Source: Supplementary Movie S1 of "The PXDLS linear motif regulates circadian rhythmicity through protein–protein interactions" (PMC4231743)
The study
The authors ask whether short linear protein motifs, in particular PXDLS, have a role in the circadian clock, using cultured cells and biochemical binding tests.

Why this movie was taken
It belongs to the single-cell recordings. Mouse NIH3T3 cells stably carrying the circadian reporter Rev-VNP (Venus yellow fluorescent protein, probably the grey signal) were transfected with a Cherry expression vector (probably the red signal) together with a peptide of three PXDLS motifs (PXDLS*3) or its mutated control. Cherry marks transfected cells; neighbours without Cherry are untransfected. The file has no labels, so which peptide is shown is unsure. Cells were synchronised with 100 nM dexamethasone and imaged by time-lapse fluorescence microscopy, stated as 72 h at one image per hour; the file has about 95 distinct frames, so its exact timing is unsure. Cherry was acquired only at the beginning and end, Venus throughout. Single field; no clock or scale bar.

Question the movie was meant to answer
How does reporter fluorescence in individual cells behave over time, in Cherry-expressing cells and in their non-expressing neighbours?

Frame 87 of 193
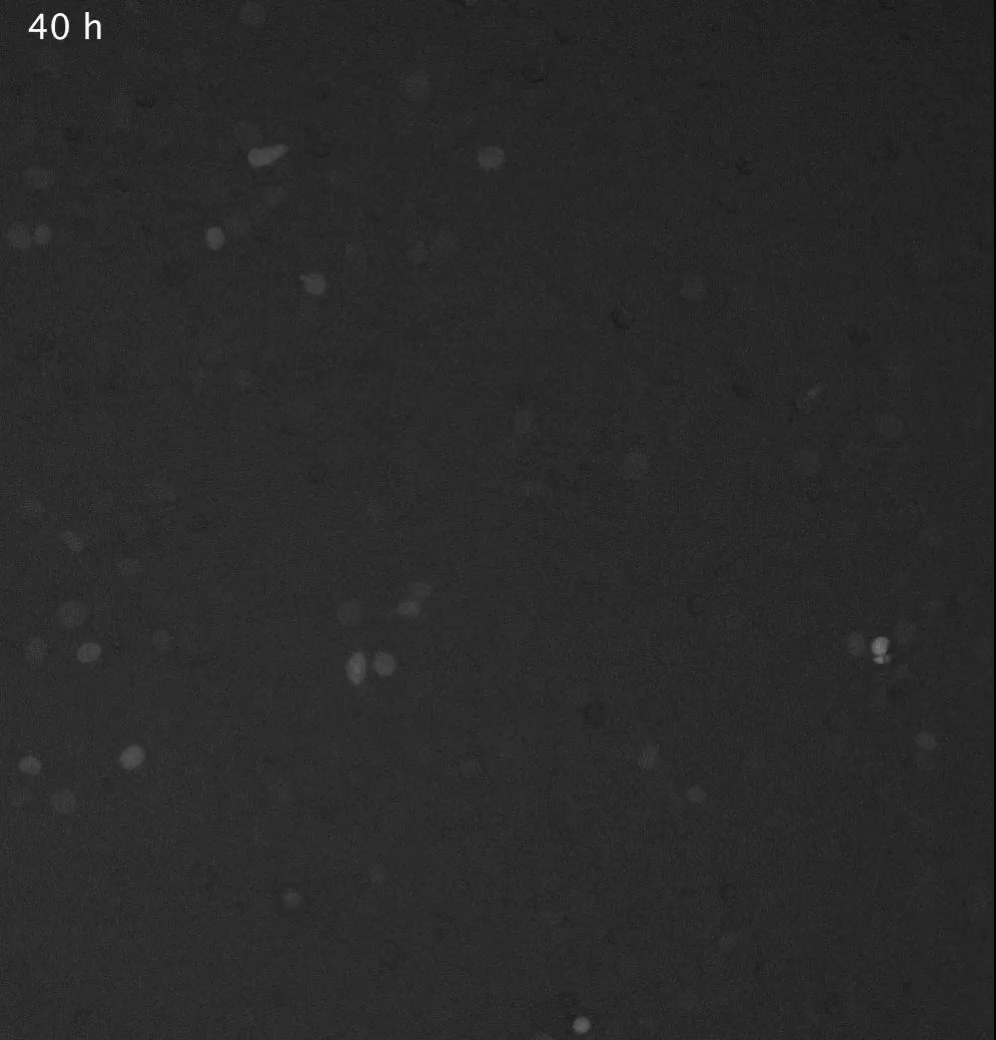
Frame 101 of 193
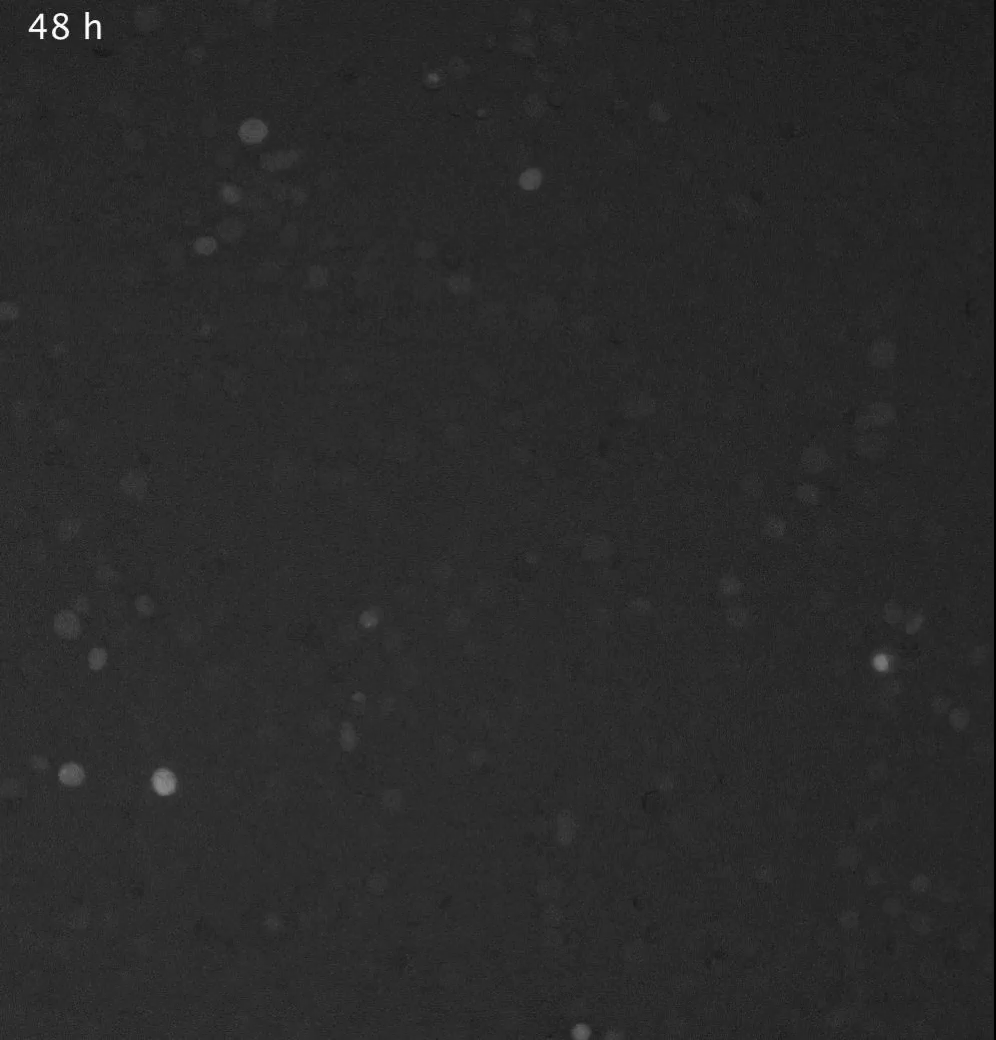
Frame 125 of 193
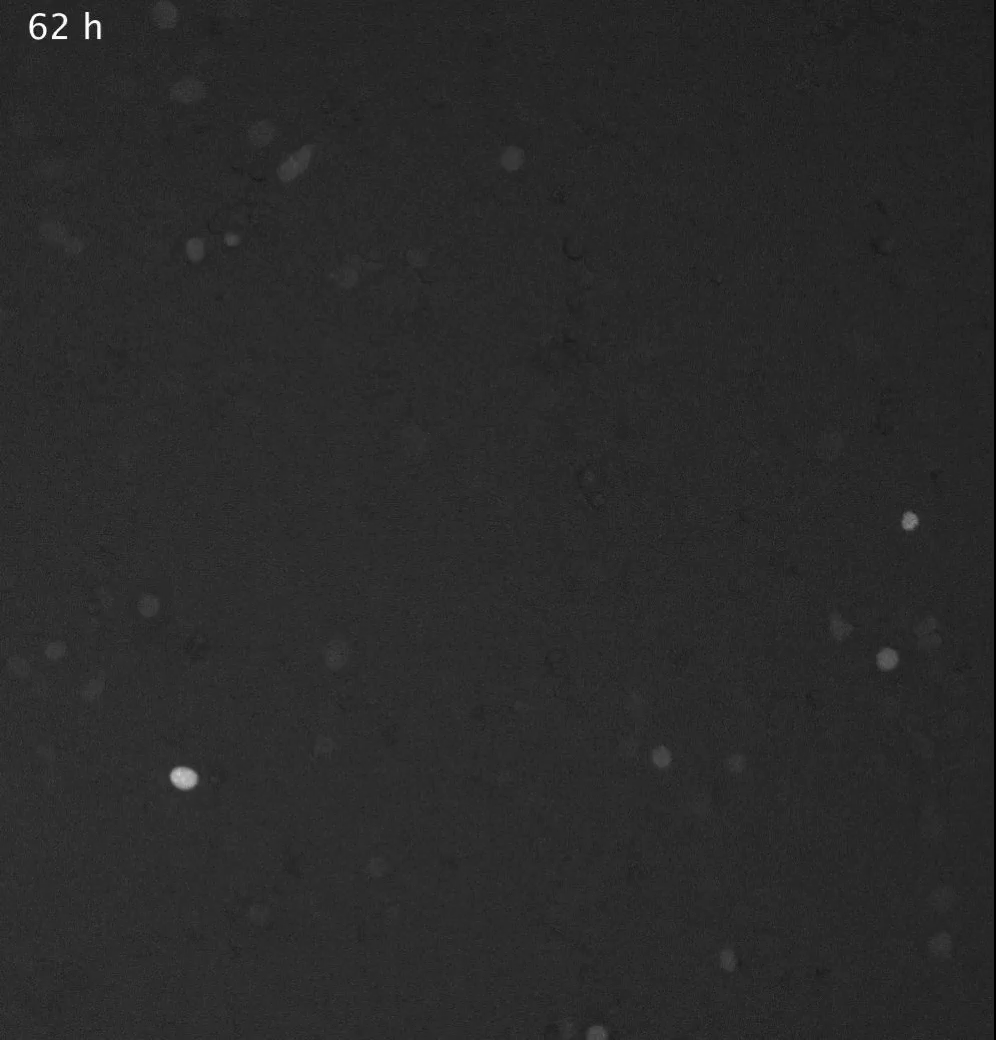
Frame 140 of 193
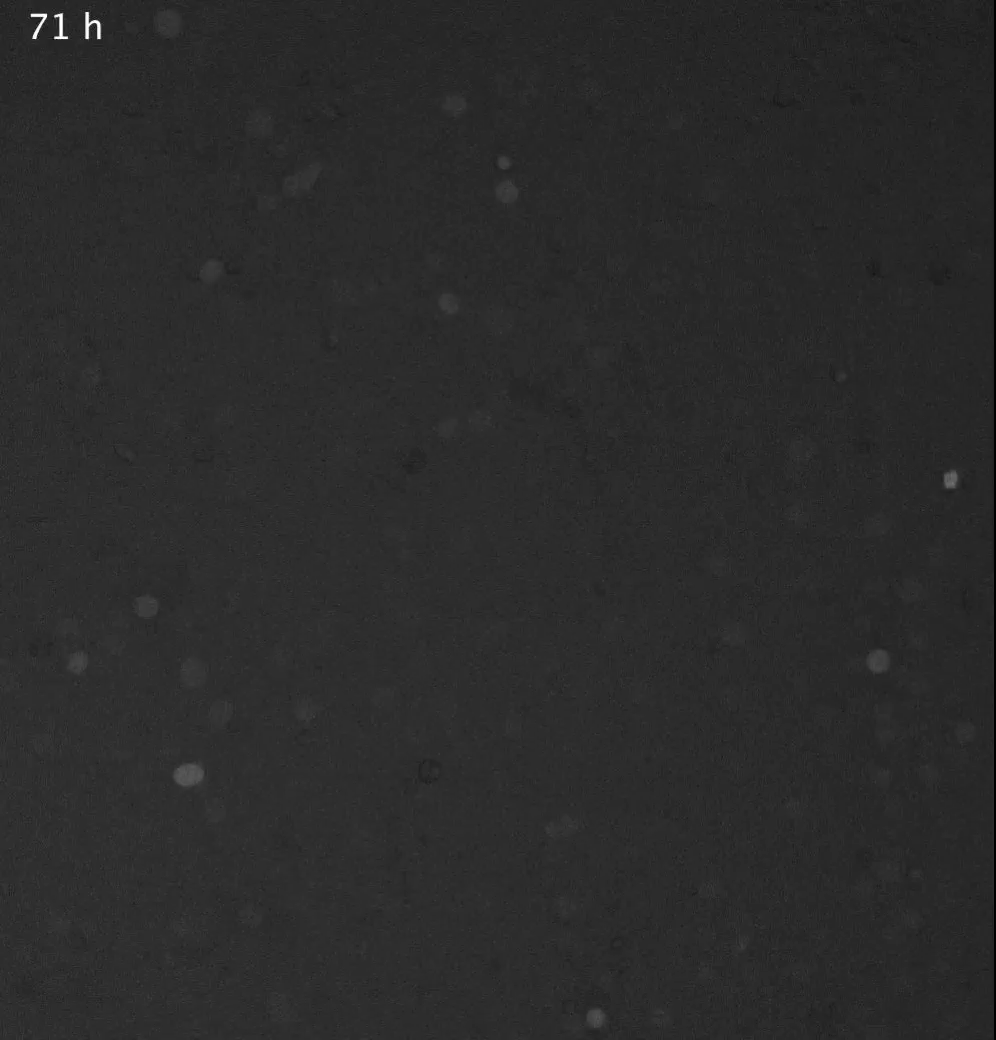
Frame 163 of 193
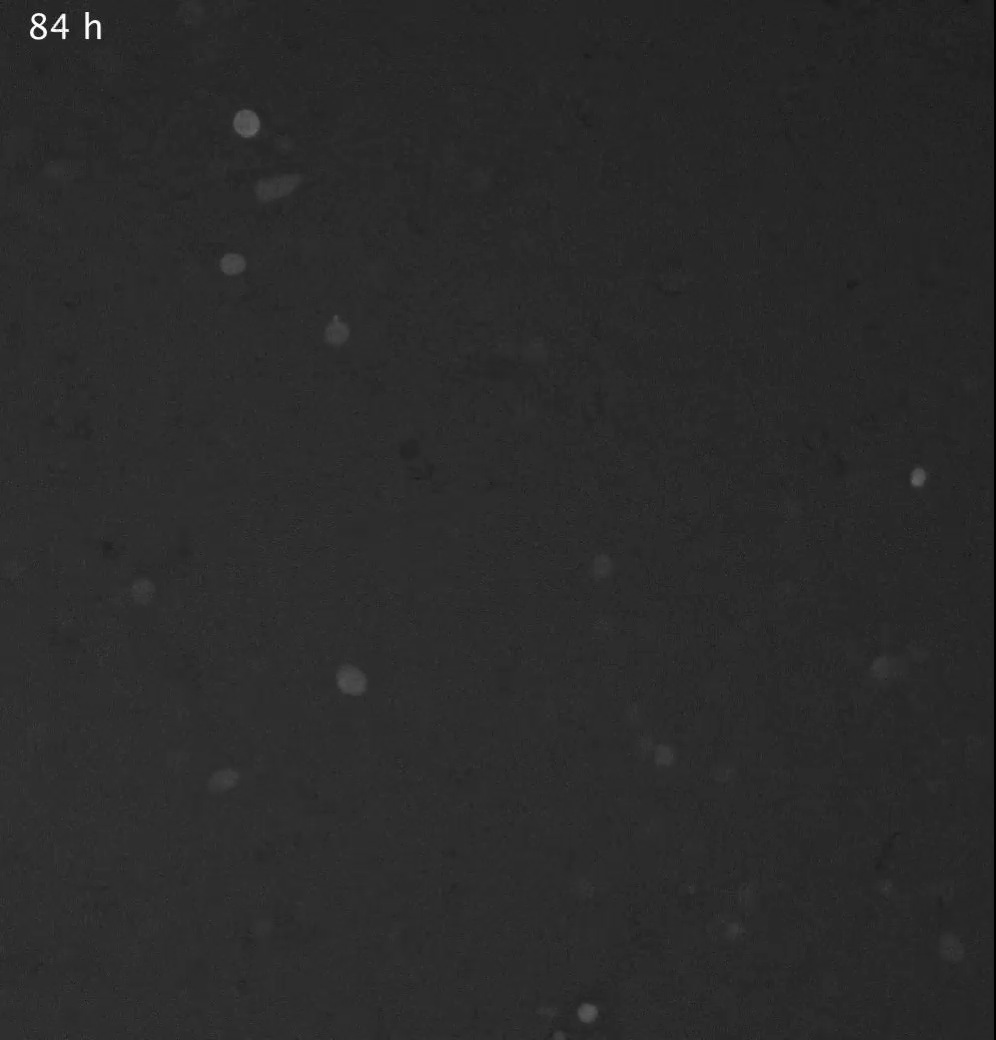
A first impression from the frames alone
Several Cherry-associated nuclei keep Venus visible through the population troughs. While most nuclei sink to background near 40, 66-69 and the late 80s, the nucleus below the upper-left group, the round one at right and the bottom-edge one can be found in almost every sampled frame from about 36-40 h to 92 h, and a dim left nucleus does the same from about 62 h. Each lies in or overlaps a strong Cherry body at the end. This is more specific than Cherry nuclei being brighter at the end: their troughs look shallow. A raised trough would fit weakened repression of the Rev-erb-alpha promoter, as expected if a peptide competes for corepressor binding. Slower Venus turnover, stress or survivor bias would look similar. Few cells are involved, Cherry status between the ends is unknown and the peptide is unlabelled.

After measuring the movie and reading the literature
Some red cells keep their reporter visible
Four nuclei that end inside brightly red (transfected) cells stay visible late in the film while neighbours go dark, but the paper already plots irregular, never-dark peptide cells, one published curve probably comes from one of these nuclei, and the peptide is not shown to be the cause because red cells in the second film do the same.

The decisive comparison could not be made: the files do not say which peptide they show, and there is no Cherry-alone film or reporter half-life. The one comparison available speaks against a peptide-specific reading. In the second film, 2 of 2 trackable red cells also had shallow late reporter swings (ratios 0.51 and 0.55).

The observation itself is right. In 93 hourly Venus frames, the upper-left and right nuclei were found in every frame, the bottom nucleus was lit from about 28 h, and the dim left one from about 62 h. All 4 end in saturated Cherry. When I chose late tracks without regard to Cherry, 4 of 4 red-cell tracks had minimum/maximum ratios of 0.45-0.72 and 4 of 4 others 0.05-0.28. That is eight tracks, three of them already named and one near noise.

Several measurements narrow the claim. Eleven of 19 final Cherry bodies show little Venus. Four of the five bright ones are the nuclei already picked, so their enrichment is not independent. In the second film 5 of 12 red-negative tracks also had ratios of 0.45 or more, mostly dim ones. The right nucleus itself falls about fourfold, and the elongated nucleus in a Cherry mass swings deeply. At 36-40 h the upper-left nucleus was at its own crest. Part of the persistence is therefore being out of step, not a raised trough.

The source paper already shows this behaviour. It reports that PXDLS*3, not its mutant, disrupts single-cell rhythm, and Figure 3B plots a flat, high mean above the neighbours' troughs. One of the 4 nuclei, the right one, follows 1 of 10 published PXDLS*3 curves: r=0.965, 0.86 without slow trends, with the next-best of 39 tracks at 0.81. This suggests, at about 80%, that the film is the PXDLS*3 condition. Against that, the upper-left nucleus fits a mutant curve at 0.91, better than any PXDLS*3 curve, although at a time offset inconsistent with the first match.

Cause and mechanism are untested. The first reader's corepressor idea has no test here; the paper favours BMAL1/CLOCK binding and possibly CRY1. General transfection effects, survivor bias and slow reporter turnover remain open. As a lead its value is low: the behaviour is in the paper, and what is seen here is a handful of cells.

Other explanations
1. General effect of transfection, Cherry load or late damping, not the peptide (about 30%): File004's 2 of 2 Cherry tracks also have shallow late ratios. Against: the paper's mutant cells keep regular rhythms. If File004 is also PXDLS*3, this rival loses its support.
2. Survivor or selection bias (about 40% as a contributor): only nuclei that stay visible can be tracked, and 11 of 19 end Cherry bodies show little Venus. For: 4 of the 5 bright Cherry bodies are the nuclei already chosen. Against as sole cause: the Cherry-blind 4/4 against 4/4 separation, with only 8 tracks.
3. Slower Venus turnover or stress (about 15%): not tested. Against for 1 nucleus: track 35 loses most of its signal, 94 to 24, in about 20 h.
4. Corepressor competition at the Rev-erb-alpha promoter, the first reader's reading (about 10%): no test here.
5. Cherry bleed-through (under 3%): signal is nuclear, and many saturated Cherry bodies are dark in Venus.
6. Tracking swaps: under 5% for tracks 10 and 35, followed by eye at sampled frames from 34 h; higher before that and for track 30.

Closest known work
PMC4231743 (source; passages and Figure 3 opened) is nearest: same cells and effect, and probably 1 of 10 plotted PXDLS*3 curves is track 35. Left as new: only the wording (raised floor, out of step) and the uneven Venus among Cherry bodies, neither established. PMC2915961 (passages opened): tracking of Rev-VNP NIH3T3 nuclei, whose normal troughs approach background; no peptide. PMC4299496 (search abstract only): Rev-Erb-alpha-YFP NIH3T3 cycles; no clock-disrupting peptide.

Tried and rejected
Right-edge false tracks (x about 980) excluded. Inverted-image noise floor unusable. Brightness-matched trough/crest ratios at 44-74 h inconclusive, because most dim nuclei were lost. Matching tracks to mutant curves to identify File004 failed: its Cherry tracks reached at most 0.76 (track 46) and none was convincing. Curves were digitised by eye. Track 10 as a second published PXDLS*3 cell was rejected. Checks gave no output and were rerun as checks.

